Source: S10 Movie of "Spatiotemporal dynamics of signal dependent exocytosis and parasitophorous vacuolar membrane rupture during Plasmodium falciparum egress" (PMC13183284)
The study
The authors film live Plasmodium falciparum schizonts (late, dividing parasites) in human red blood cells to study secretion from exonemes, vesicles carrying egress proteases, and how daughter parasites (merozoites) leave the host cell. They also test the role of PfERC, a calcium-binding protein of the endoplasmic reticulum.

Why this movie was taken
It is the control for the PfERC knockdown. In PfERC-M9/PMX-SEP parasites the PfERC gene carries an inactive ribozyme (M9), so glucosamine should not lower PfERC. Parasites had glucosamine from the ring stage, then compound 1 (C1), an inhibitor of protein kinase G, for 4 h from 44 h post-invasion; C1 was washed off before filming. Left: transmitted light. Right: SEP fluorescence (grey). SEP, a pH-sensitive GFP fused to the exoneme protease plasmepsin X (PMX), is dark in acid and fluoresces at neutral pH. Wide-field microscopy, one frame per 45 s, 0 to 29 min 15 s on the printed clock. Scale bar 5 µm.

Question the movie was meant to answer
In glucosamine-treated control schizonts, what happens to the PMX-SEP signal and to the infected cells after C1 is removed?

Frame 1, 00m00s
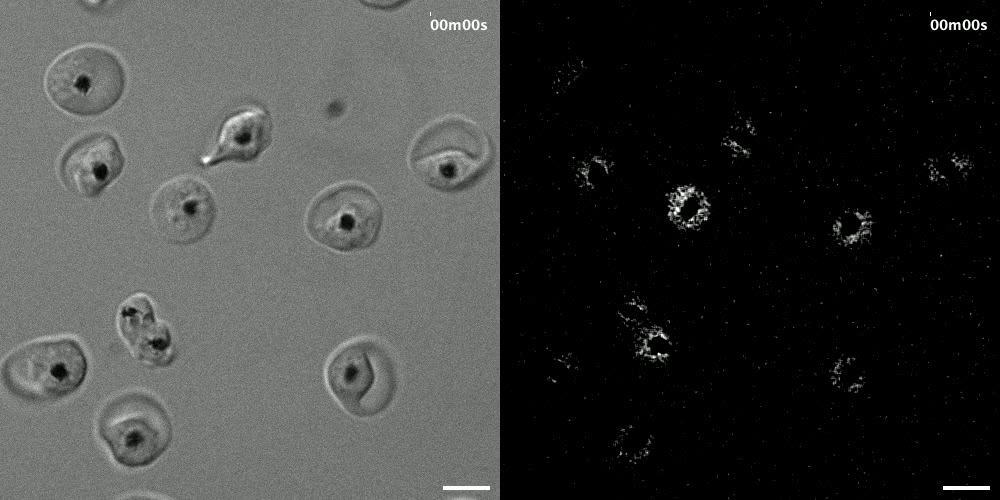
Each red cell here holds a late schizont, a cluster of merozoites packed inside a parasitophorous vacuole and arranged around the dark haemozoin left from haemoglobin digestion. To get out, the parasite activates protein kinase G, which from other work raises cytosolic calcium and triggers exoneme exocytosis. Exonemes release SUB1, the protease matured by PMX, into the vacuole; the vacuolar membrane then breaks, followed by the red cell membrane. PMX-SEP should be quenched in acidic exonemes and brighten when they open to a neutral compartment. C1 held the parasites just before this step, so washout tests whether they secrete and escape with PfERC intact.

Most cells still look pre-egress: several schizonts sit to one side of their host with a clear boundary against remaining red cell cytoplasm, consistent with an intact vacuole, and their PMX-SEP is faint and patchy. In schizonts of the same study filmed with C1 still present, PMX-SEP stays near background, so this weak signal probably includes exoneme discharge begun between washout and filming; incompletely quenched reporter could add to it. One rounded cell near the centre is much brighter, with PMX-SEP surrounding its pigment and no obvious vacuole boundary; it may have secreted more, though one frame cannot separate this from higher expression. A compact, irregular cell with two pigment clumps, probably doubly infected, is also fairly bright. No free merozoites are evident yet.

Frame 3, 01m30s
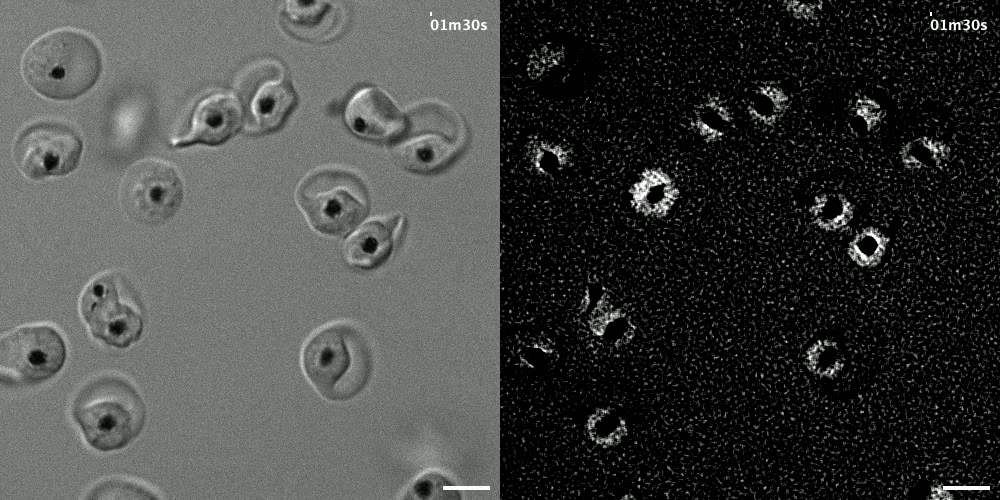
The schizonts remain before egress: in this first minute and a half no cell releases merozoites, and those with a clear vacuole boundary keep it. In one cell right of centre that boundary even becomes more distinct, more likely because the settling cell tilts than because the vacuole changes. Additional infected cells drift or sink into view, which is cell movement rather than parasite activity.

PMX-SEP looks stronger in nearly every schizont, but the empty background rises with it, mostly in one step by 45 s, so image scaling or focus probably explains much of the gain and I would not call it synchronous exocytosis. The signal still surrounds the haemozoin, where merozoites are packed and where the pigment itself absorbs light. The central schizont stays brightest, as it was at the start, so it may have secreted early, but higher expression remains possible. Removing C1 lifts the kinase block, yet calcium release and exoneme fusion must still follow, so a lag is plausible.

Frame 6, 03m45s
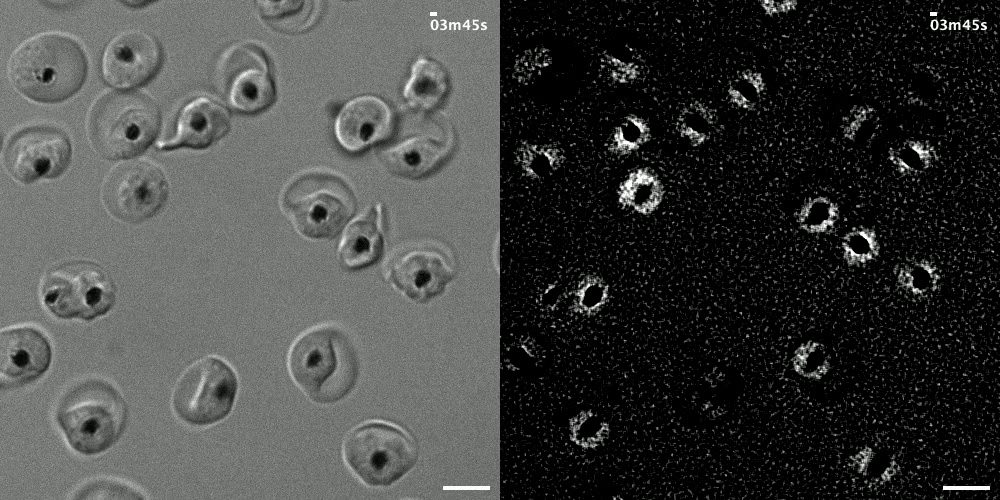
The schizonts are still before egress: nearly four minutes into filming, no host cell has ruptured or released merozoites, and the vacuole boundaries seen earlier persist. More infected cells settle among them, adding parasites without any change in those already present.

PMX-SEP shows no sustained rise beyond the flicker between frames in the cells that can be followed, so there is no clear new exoneme discharge. The brightest schizont holds a steady level, which fits either secretion completed before filming or high expression; its signal remains around the pigment, within the host outline, so nothing suggests PMX-SEP has spread through the red cell. In the doubly infected cell, the parasite with the larger pigment clump stays brighter than its partner as the cell turns, so the two probably differ in maturity or reporter level, although focus may contribute. Such differences would be one reason for parasites released from the same kinase block not to secrete in unison.

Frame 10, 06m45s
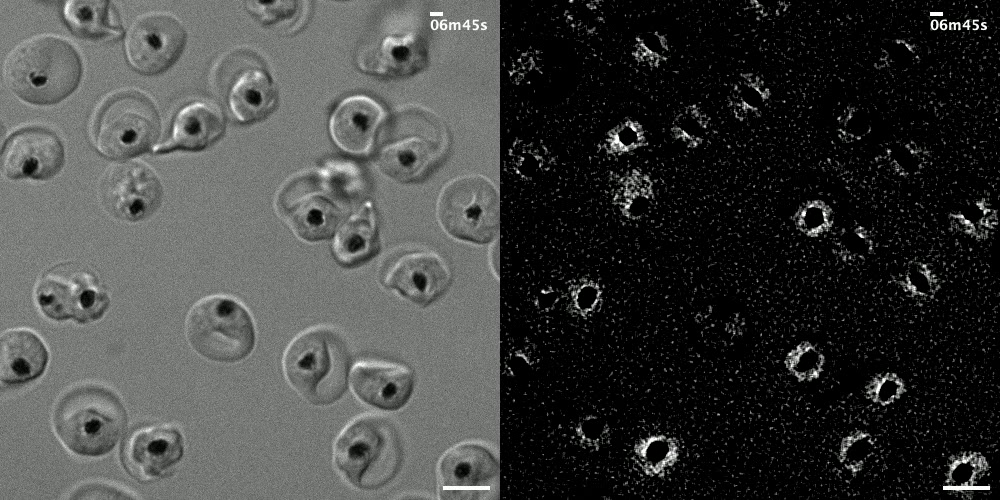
The schizont that was brightest from the start, just left of centre, has moved on: its vacuole has probably broken while the red cell membrane still holds. Until 04m30s PMX-SEP packed tightly around its pigment. By 05m15s that signal had fallen to about a quarter and become patchy, and the interior turned granular. Now individual merozoites can be made out within the round host outline, with the pigment compact and off to one side. PMX-SEP concentrated in the vacuole probably diluted into the host cell once the membrane opened. This supports secretion having begun before filming in this cell.

Three other closed schizonts also lose more than half of their PMX-SEP in a single 45 s step: one at the lower left by 05m15s, one near the left edge in the upper left by 06m00s, and a tapered one right of centre by 06m45s. Their pigment stays dark, so focus alone is unlikely, although a drifting cell has just reached the tapered one. In other work a sharp fall in a vacuolar reporter marks vacuole rupture, about six minutes before merozoite release (PMC11731718). The lower-left parasite still shows its edge against the red cell cytoplasm, so leakage through a porated vacuole is an alternative. The steps differ in time, so exit is asynchronous.

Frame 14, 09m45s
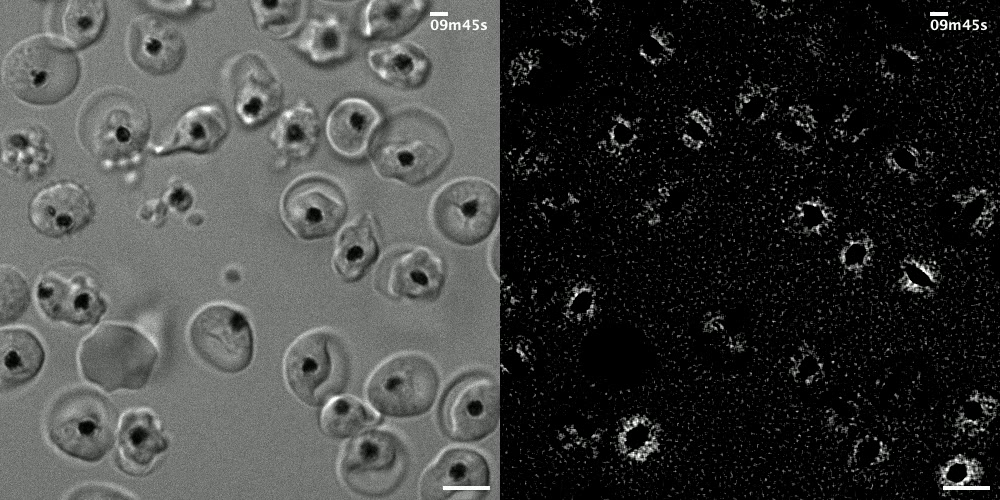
The schizont whose vacuole had already broken now completes egress: its red cell membrane gives way between 08m15s and 09m00s, almost four minutes after its PMX-SEP collapsed. Merozoites scatter, some coming to rest against the neighbouring infected cell, leaving pigment with a few attached bodies and little PMX-SEP. A second schizont near the left edge goes from compact to a loose cluster by 09m45s. It had lost most of its PMX-SEP at 06m00s, so it kept almost the same delay, although its interior never looked granular.

More closed schizonts follow the first step. The neighbour of the first cell and another below centre lose over half their PMX-SEP by 07m30s, and one in the lower right drops from a bright ring to background by 09m00s. All three still show a curved edge beside the parasite when the signal falls, so the vacuole may leak before it breaks up, or that edge may partly be a dimple in the host. The tapered schizont right of centre recovers only slightly, arguing that its earlier loss was real.

A two-pigment host that settles beside the first cell is crenated by 08m15s, before any merozoite is free in view, and is smoother by 09m45s. A pigment-free red cell shows no PMX-SEP.

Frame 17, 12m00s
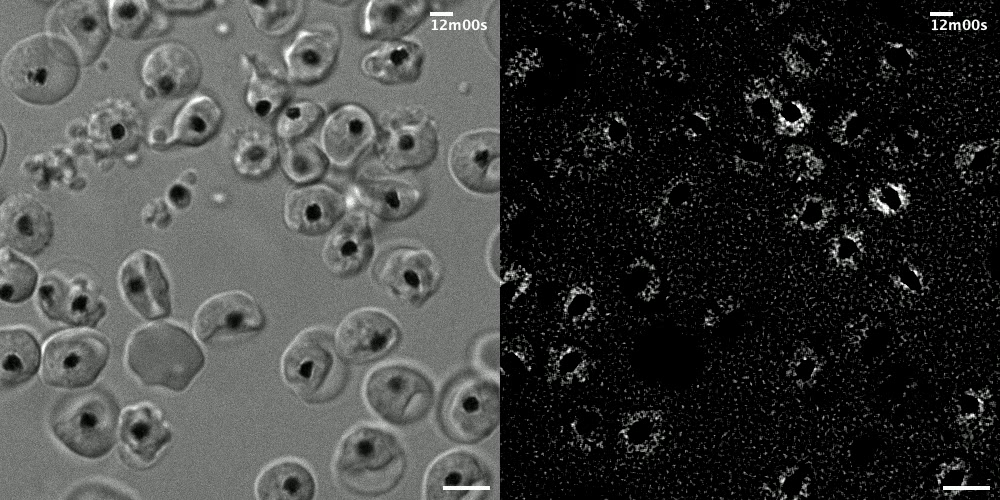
Some host red cells now contract around their schizonts. The infected cell beside the first merozoites scallops by 11m15s and draws in by 12m00s, and a large host right of centre, about 8.5 µm across, scallops from 10m30s with no merozoites evident on it. From other work, the red cell compartment shrinks around the vacuole in the minutes before egress (PMC3564835), which would explain both; merozoite contact could add to the first, which had already lost much of its PMX-SEP at 07m30s.

At the left edge, a host partly in view is replaced by loose merozoites at 10m30s, so another schizont has probably opened. Merozoites from the second rupture loosen and spread, some reaching the first group.

Reporter keeps being lost from closed cells in single steps. A tapered schizont in the upper left falls from a clear ring to almost nothing by 10m30s while its pigment stays sharp. In the lower left, a lobed schizont loses about half by 11m15s without changing its lobed outline. The lower-right schizont remains without PMX-SEP although a curved edge shows beside its pigment, so its loss lasts; tilt is unlikely. Bright PMX-SEP right of centre belongs to schizonts settling into focus, so it does not time new exocytosis.

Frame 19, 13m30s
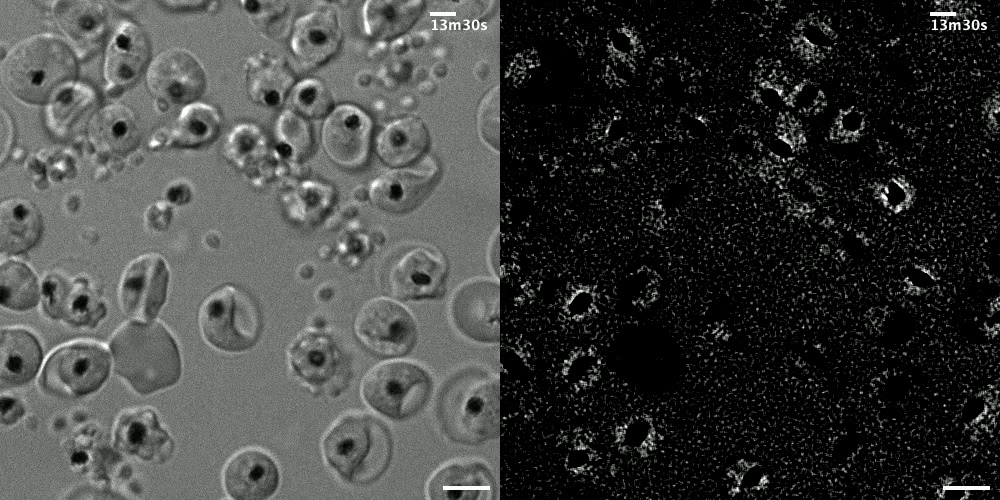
Egress now accelerates: four schizonts release merozoites within 90 seconds. Two neighbours right of centre go from compact to loose merozoites between 12m00s and 12m45s, and their PMX-SEP falls from a ring around the pigment to faint, dispersed patches; one is the tapered schizont that dimmed at 06m45s, six minutes earlier. One in the upper right and a round one in the lower left are still enclosed at 12m45s but open by 13m30s. The lower-left one had lost PMX-SEP at 05m15s, yet kept a visible inner edge until 12m45s, so reporter loss can precede opening by about eight minutes.

Below centre, a schizont loses its remaining PMX-SEP by 12m45s with its inner edge still visible; by 13m30s its host is scalloped and drawing in. Its pigment blurs in the same frame, so focus contributes.

The large host right of centre and the one beside the first merozoites smooth out, but smaller: from about 8.5 to 5.4 µm and from 7.6 to 5.6 µm across. This is contraction into compact cells around the parasites, not recovery.

An indented schizont right of centre gains PMX-SEP from 11m15s to a full ring by 13m30s with sharp pigment. This is a candidate for exoneme discharge, although it was as bright at 01m30s before it turned. The brightest schizont stays compact.

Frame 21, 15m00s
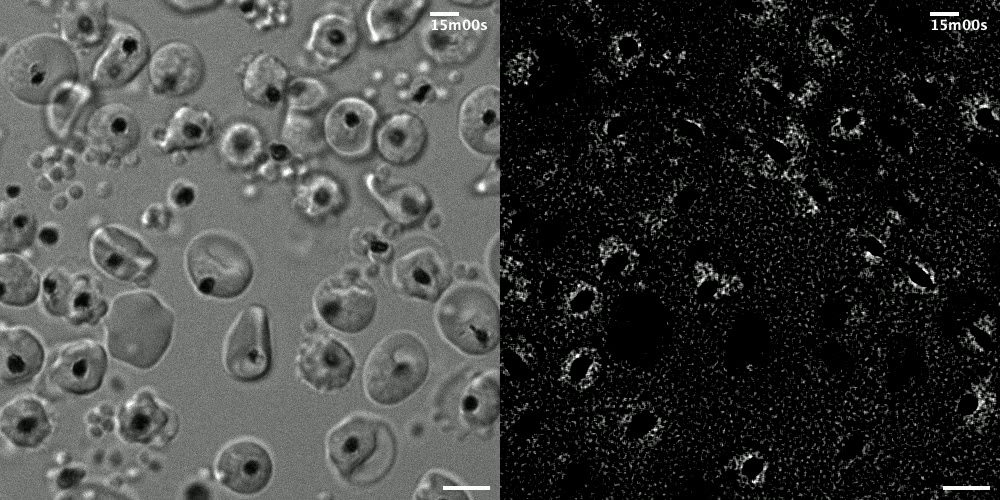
The freed merozoites now disperse from their residual haemozoin, and new ruptures are fewer than in the last interval. Merozoites in the upper right scatter and leave bare pigment. Those in the lower left separate into a small group beside a schizont that is still lobed and closed. At the upper edge, a schizont probably bursts by 15m00s, since its contents now look like loose merozoites. The tapered host in the upper left becomes lobed and starts to draw in its tail. Merozoites lie against it, but it lost its PMX-SEP at 10m30s, so pre-egress contraction explains this at least as well as contact.

The schizont with the strongest PMX-SEP loses most of its signal by 15m00s, but its host turns sharply and the pigment defocuses, so I would not call vacuole rupture. Near the centre, a large host that had shown only two weak patches gains PMX-SEP by 15m00s beside its pigment. Exoneme discharge could do this, but the cell reorients at the same time, so better focus is an alternative.

The scalloped schizont below centre still encloses its parasites in a contracted host without PMX-SEP, leaving its probable vacuole rupture unconfirmed.

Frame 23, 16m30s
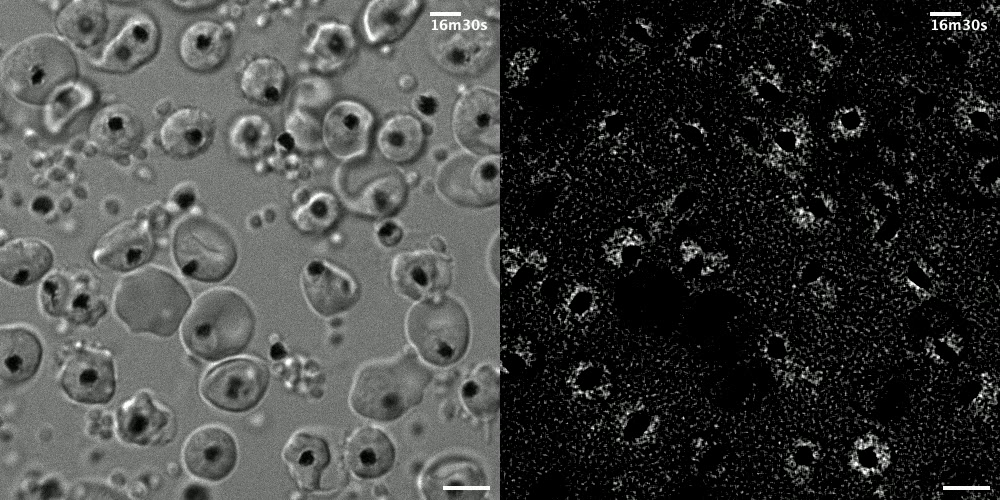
The scalloped schizont below centre finishes egress. Its host first rounds up and smooths by 15m45s, about 6 µm across, with coarse, separate bodies inside, then opens by 16m30s, leaving merozoites clustered beside bare pigment. Its vacuole had therefore broken by 15m45s at the latest, and perhaps when its last PMX-SEP went at 12m45s, three to four minutes before opening, close to the first cell's delay. Weak, patchy PMX-SEP lingers around this pigment and among the merozoites, so some reporter probably stays membrane-associated. At the left edge, a host still closed at 15m00s is replaced by loose bodies at 15m45s, so a second opening is probable there.

Along the lower edge, a schizont loses its bright PMX-SEP by 15m45s while its host stays round; no separate merozoites show and its pigment softens, so tilt or focus may explain it. The bright schizont to its right has only just settled in.

The lobed upper-left host finishes drawing in its tail and becomes a compact sphere, but stays closed. A large host right of centre becomes drawn out, possibly by contact with other cells. Several large hosts stay closed with no PMX-SEP or only a weak patch, so they probably carry younger parasites.

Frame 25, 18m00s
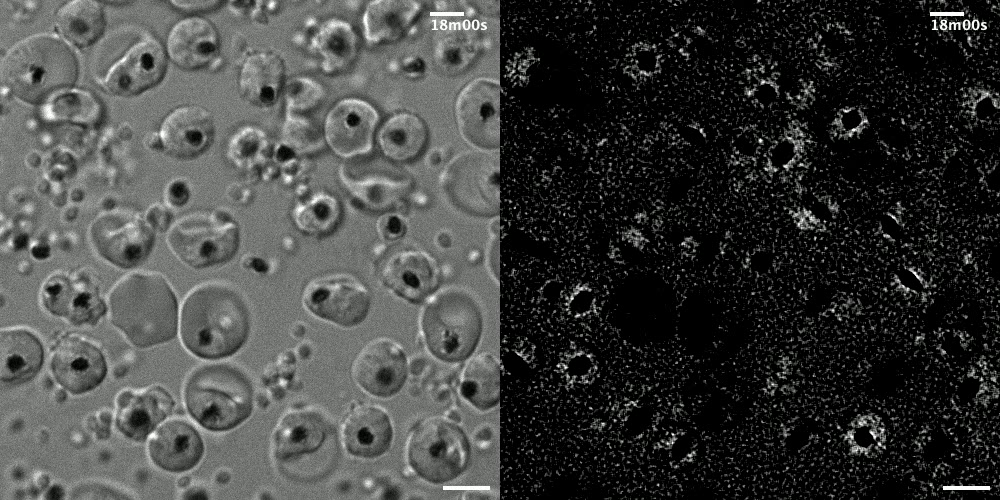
Asynchronous egress continues, with at least two more schizonts opening. In the upper left, the compact host that had crenated and contracted beside the first merozoites is replaced by 17m15s by a spray of merozoites, which merges with those already free; only faint, dispersed signal remains there by 18m00s. It opens about four minutes after its contraction was complete and almost ten after its main PMX-SEP loss, so contraction there was a step towards egress. At the left edge, another stays enclosed at 17m15s but leaves pigment and loose bodies by 18m00s. A small schizont above centre shows coarse, distinct bodies by 18m00s; whether its host membrane has opened is unclear.

The drawn-out large host right of centre, which lost its PMX-SEP at 09m00s, becomes a compact, rounder cell by 17m15s, down from about 7.4 to 6 µm across. The angular lower-left host also draws in to a smaller, rounder cell, with short projections on its edge, while keeping its PMX-SEP ring. Both therefore contract rather than regain their earlier shape. The brightest schizont, near the lower edge, stays closed. Beside it, patchy PMX-SEP reappears around the pigment that dimmed at 15m45s, so focus or tilt caused that dimming.

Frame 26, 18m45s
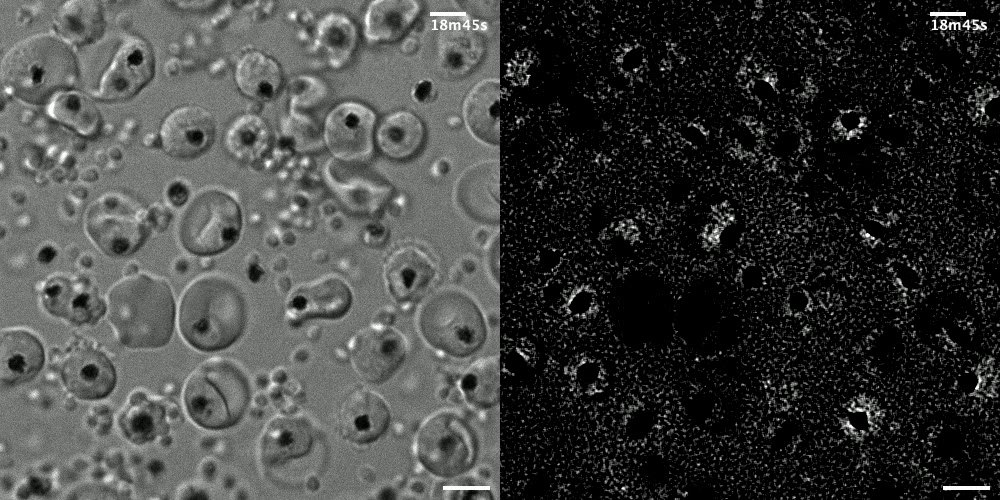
Egress takes another burst: at least three hosts that were closed at 18m00s are gone by 18m45s. A round schizont at the lower left and another near the upper edge are replaced by scattered bodies. The small one right of centre, which had patchy PMX-SEP beside its pigment, gives way to loose merozoites, and its signal disappears with it. All open within one 45 s interval, so any separate vacuole-rupture phase is unresolved. Above centre, merozoites spread away from pigment that still had strong PMX-SEP at 18m00s, and that signal fades, probably through dilution or transport on dispersing material.

The small granular schizont above centre is now round with distinct bodies inside, so its vacuole has probably broken while the host membrane holds.

Left of centre, the large host whose PMX-SEP rose by 15m00s was folded and dim at 18m00s; it now rounds up and the signal beside its pigment is strong again, with a boundary still visible inside. This return follows its turning, so it is not a new discharge. The signal stays well above what the same host showed before 10m00s, so an earlier rise remains possible. The brightest schizont near the lower edge remains closed.

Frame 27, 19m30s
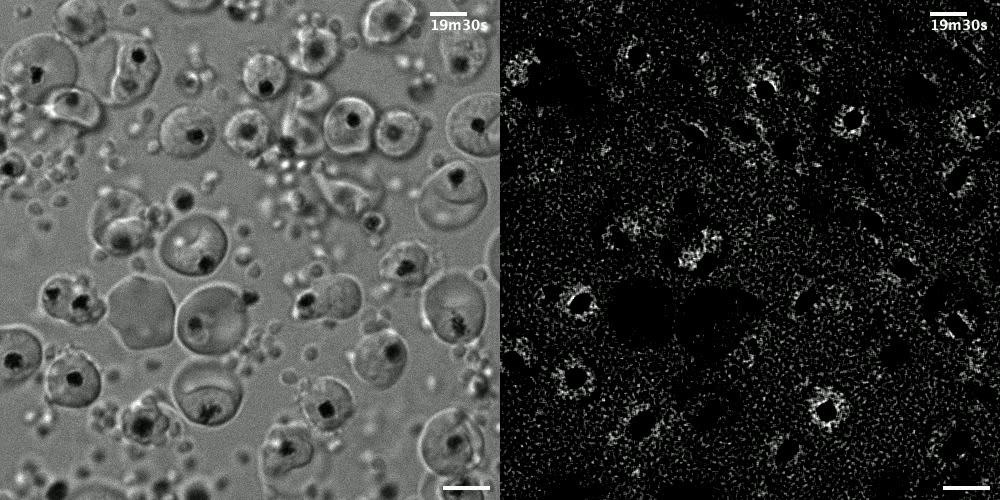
Egress slows again after the burst. The clearest candidate is a schizont at the right edge: its host and the bright PMX-SEP beside its pigment are replaced by loose bodies and faint, scattered patches. Rupture would dilute the reporter this way, though at the edge of the field drift of the intact cell remains possible.

Elsewhere hosts mostly deform without opening. The brightest schizont, near the lower edge, shifts sideways and develops a bumpy margin next to free merozoites, yet keeps a fuller PMX-SEP ring around its pigment, so its reporter stays concentrated close to the packed parasites. Near the upper edge, another host becomes angular where loose bodies touch it. Left of centre, the PMX-SEP patch persists beside the pigment in the host that rounded up. It has now been visible for over four minutes except when the cell was folded, so it is lasting signal in a closed, uncontracted host; exoneme discharge could produce it, but the movie does not prove that.

The small granular schizont above centre now looks smoother around compact pigment, weakening my reading that its vacuole had broken.

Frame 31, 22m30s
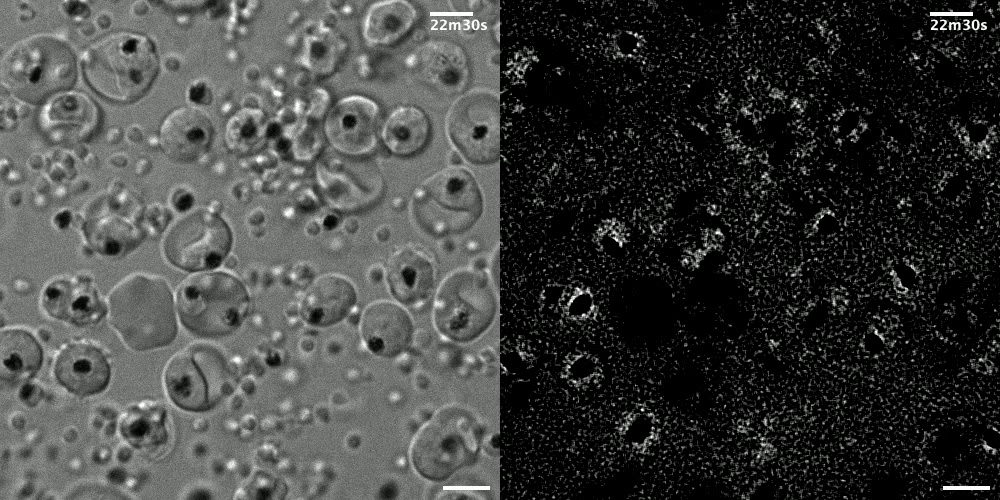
The schizont with the strongest, longest-lasting PMX-SEP finally escapes. It holds a compact ring around its pigment, inside a closed host, through 21m45s, but by 22m30s the cell has gone, leaving scattered merozoites and faint, dispersed reporter. A round schizont above centre also opens in that last 45 s, adding merozoites and pigment to the nearby crowd as its ring gives way to weak patches. Neither shows a resolved vacuole-rupture phase beforehand. Strong reporter therefore did not prevent escape, but neither did it predict its timing.

The indented schizont right of centre, which had held a stable ring since about 13m30s, loses half of its PMX-SEP by 22m30s while its pigment stays sharp and its host closed. This resembles the earlier reporter losses that preceded opening.

The upper-left two-pigment host unfolds back to a large disc, so that bend was elastic. The pinched one right of centre instead rounds into a compact cell. Left of centre, the PMX-SEP patch remains in a closed host more than seven minutes after it strengthened, so if exonemes did discharge there, rupture has not followed. The small granular schizont above centre again shows coarse bodies, leaving its vacuole state unsettled.

